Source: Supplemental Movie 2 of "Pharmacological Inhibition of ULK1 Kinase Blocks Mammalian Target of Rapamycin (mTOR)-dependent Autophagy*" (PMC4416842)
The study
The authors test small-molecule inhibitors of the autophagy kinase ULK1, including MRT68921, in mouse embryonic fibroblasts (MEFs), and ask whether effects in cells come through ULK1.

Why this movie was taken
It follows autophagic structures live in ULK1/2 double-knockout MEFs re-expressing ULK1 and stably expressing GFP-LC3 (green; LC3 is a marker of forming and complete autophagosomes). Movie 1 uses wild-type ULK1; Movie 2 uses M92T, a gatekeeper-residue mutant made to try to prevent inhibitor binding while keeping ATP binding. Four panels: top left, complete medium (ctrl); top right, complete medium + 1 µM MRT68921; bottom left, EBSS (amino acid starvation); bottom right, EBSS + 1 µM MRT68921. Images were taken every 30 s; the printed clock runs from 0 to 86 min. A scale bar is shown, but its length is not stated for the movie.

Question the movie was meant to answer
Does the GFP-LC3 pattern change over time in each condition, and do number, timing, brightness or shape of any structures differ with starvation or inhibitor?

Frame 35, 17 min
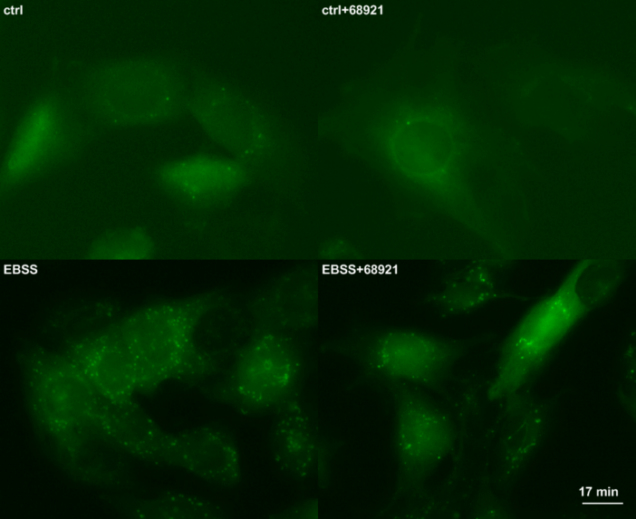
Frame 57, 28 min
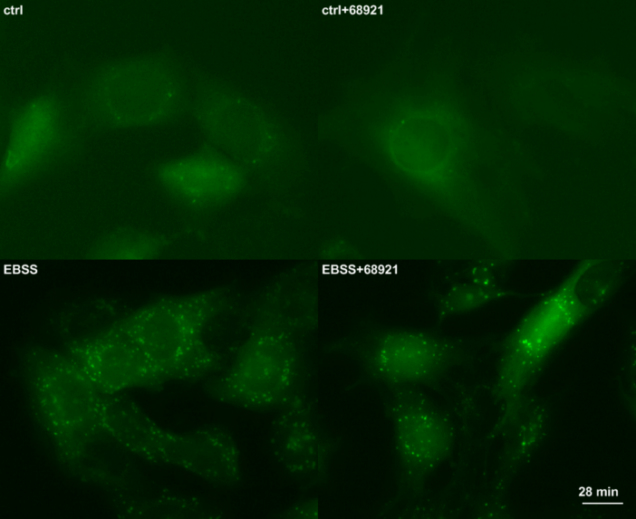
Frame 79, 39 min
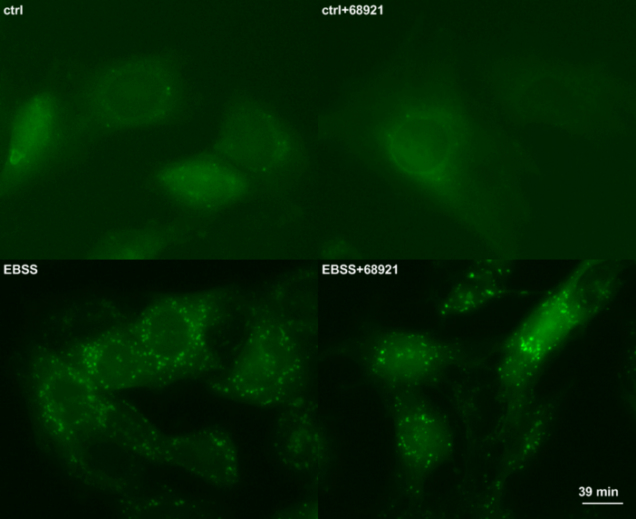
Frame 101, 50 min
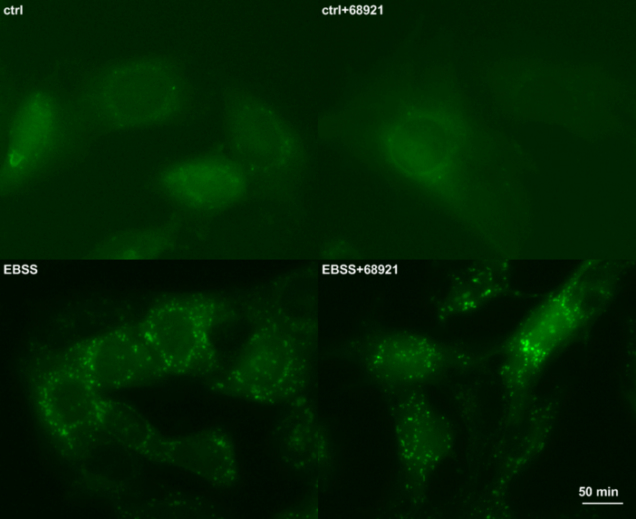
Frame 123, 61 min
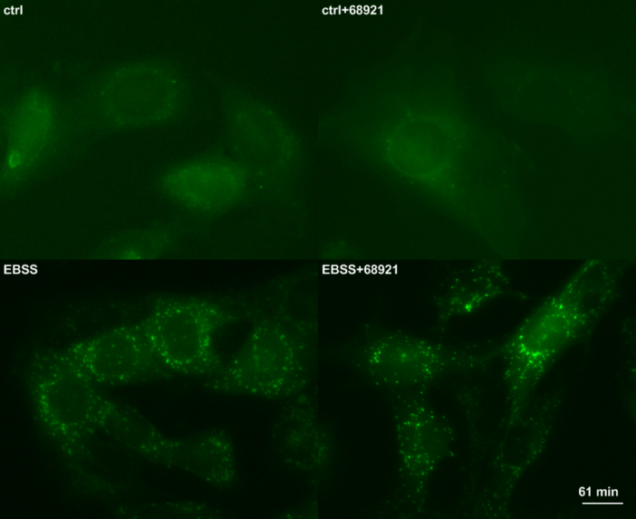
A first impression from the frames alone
A pre-existing dark vacuole slowly acquires and keeps an LC3 coat in a well-fed cell. In the frames, the lumen is dark before its edge gains LC3 from about 9 min, becomes a clear ring by about 28 min and stays bright to the end, while puncta in the fed field remain sparse. LC3 arriving on an existing membrane suggests conjugation to a single membrane (macropinosome, phagosome or damaged lysosome), which can proceed without the ULK1 complex. The persistence of over an hour is unusual for a structure heading to rapid degradation, and it shows that not every LC3 signal here reports ULK1-driven autophagy.

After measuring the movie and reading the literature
A dark vacuole gains a lasting LC3 coat
In one well-fed mouse cell, one dark bubble slowly became outlined by the autophagy marker LC3 and stayed outlined for over an hour; in the companion movie, one starved cell treated with a ULK1 inhibitor showed a similar but temporary outline.

What cannot be tested comes first. Neither movie has an endocytic tracer, damage marker, membrane count or lipidation mutant. Single-membrane LC3 conjugation is therefore an inference, and the main finding rests on one vacuole in one cell.

That vacuole is real. In the fed, untreated panel of the M92T ULK1 movie a dark vacuole is visible from the first frame. A closed LC3 ring replaces it: 60% of directions show a rim at 21 min and 96% at 33 min. Integrated signal over the surroundings rises about fourfold, passing the same-cell null from frame 40, and lasts until filming stops, while the cell body dims. Two details of the first reading fail. The 9-min onset is within noise, and the lumen brightens along with the rim, probably by blur. The cell also narrows and refocuses during onset, so timing is approximate.

The companion movie offers one clear parallel. In one starved, MRT68921-treated wild-type cell, dark vacuoles appear at the tip, seem to merge, show bright smooth rims and move inward, mostly before puncta become numerous. Excess around the main vacuole reaches 0.85 of surroundings, then falls. However, the signal of the whole cluster barely changes, so merging and shrinkage may explain part of the brightening. A fed, drug-treated cell shows small, weak rings. Four untreated cells with dark vacuoles look uncoated by eye, but one of these passes the rim test because of crowded cytoplasm. The contrast between coated and uncoated thus depends on integrated signal and eye judgement.

The best reading is LC3 on an endocytic vacuole. Damaged endolysosomes and autophagosomes fusing onto the vacuole remain live alternatives. ULK1 independence cannot be inferred from the fed M92T cell, whose ULK1 is active, and Movie 1 supports it only weakly because the drug may leave residual activity. Hour-long persistence was seen once; the Movie 1 coat faded within about half an hour of its peak.

The source paper describes only puncta, and its one figure from these movies shows cropped starved cells without rings. The process is known: LC3 coats macropinosomes in stimulated MEFs, and coats endocytic vacuoles in pancreatic cells even with MRT68921. This is an ordinary new instance, useful mainly as a caution that not every LC3 structure in these movies is a simple autophagic punctum. Dextran, galectin-3 and ATG16L1 WD40 mutants would decide its identity.

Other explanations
(1) Damaged endosome/lysosome, LC3 deposited directly or by lysophagy: about 14%. For: compartment present at the start, long persistence. Against: Movie 1's counterparts appear at the cell edge (1 cell). No damage marker, so untested.

(2) Autophagosomes clustering on or fusing with the vacuole (amphisome): about 14%. For: knobs on the ring, active ULK1 in this cell. Against: sparse puncta in the fed field and no visible accretion. Untested by marker.

(3) Large canonical double-membrane autophagosome: about 3%. Against: the dark compartment is there first.

(4) Optical effect, cytoplasmic gap or focus change: about 4%. For: focus shifts as the cell narrows, and the rim test alone also fires on a vacuole judged uncoated. Against: fourfold rise in integrated excess, beyond values at uncoated holes.

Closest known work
Nearest: PMC7469629 (opened; passages). LC3 coats endocytic vacuoles in pancreatic acinar cells about 20 min after they form; coated and uncoated vacuoles share a cell; coating is insensitive to MRT68921 and MRT67307 and reduced in Atg16L1 E230 cells; it cites the source paper. Left as new here: only the setting (fibroblasts, medium change without added agonist) and one coat lasting at least 65 min.

PMC5813257 (opened; passages): GFP-LC3 on dextran-filled macropinosomes in PDGF-stimulated MEFs and on corpse phagosomes in MEFs, needing ATG16L1's WD40 domain, not the FIP200-binding region. Differs: stimulated cells.

PMC9082624 (opened; passages) and PMC11361636 (opened; passages): CASM bypasses the ULK complex; general mechanism.

Florey et al. 2011: not opened, known only as cited in checks. PMC6957511, PMC9604515: abstracts only.

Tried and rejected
Automatic ring tracking drifted off the faint early ring; replaced by hand-keyed centres with a per-direction rim test. Early-arc test did not beat null, so the 9-min onset was dropped. The first specificity claim, that uncoated vacuoles score low on the rim test (0.18-0.40), was withdrawn as a general test: another vacuole judged uncoated scores 0.71-0.96; integrated excess was used instead. My first view of no rings with fed + inhibitor was wrong for Movie 1: small rings appear from about frame 70, rim test 0.96-1.00 at frames 78-102 against null 95% 0.27-0.35, then 0.19-0.35 at frames 110-174, where by-eye rings persist but tracked centres miss or the signal is lost. The clear claim that Movie 1's coat was newly recruited was weakened by the whole-cluster integral. No conversion to micrometres.

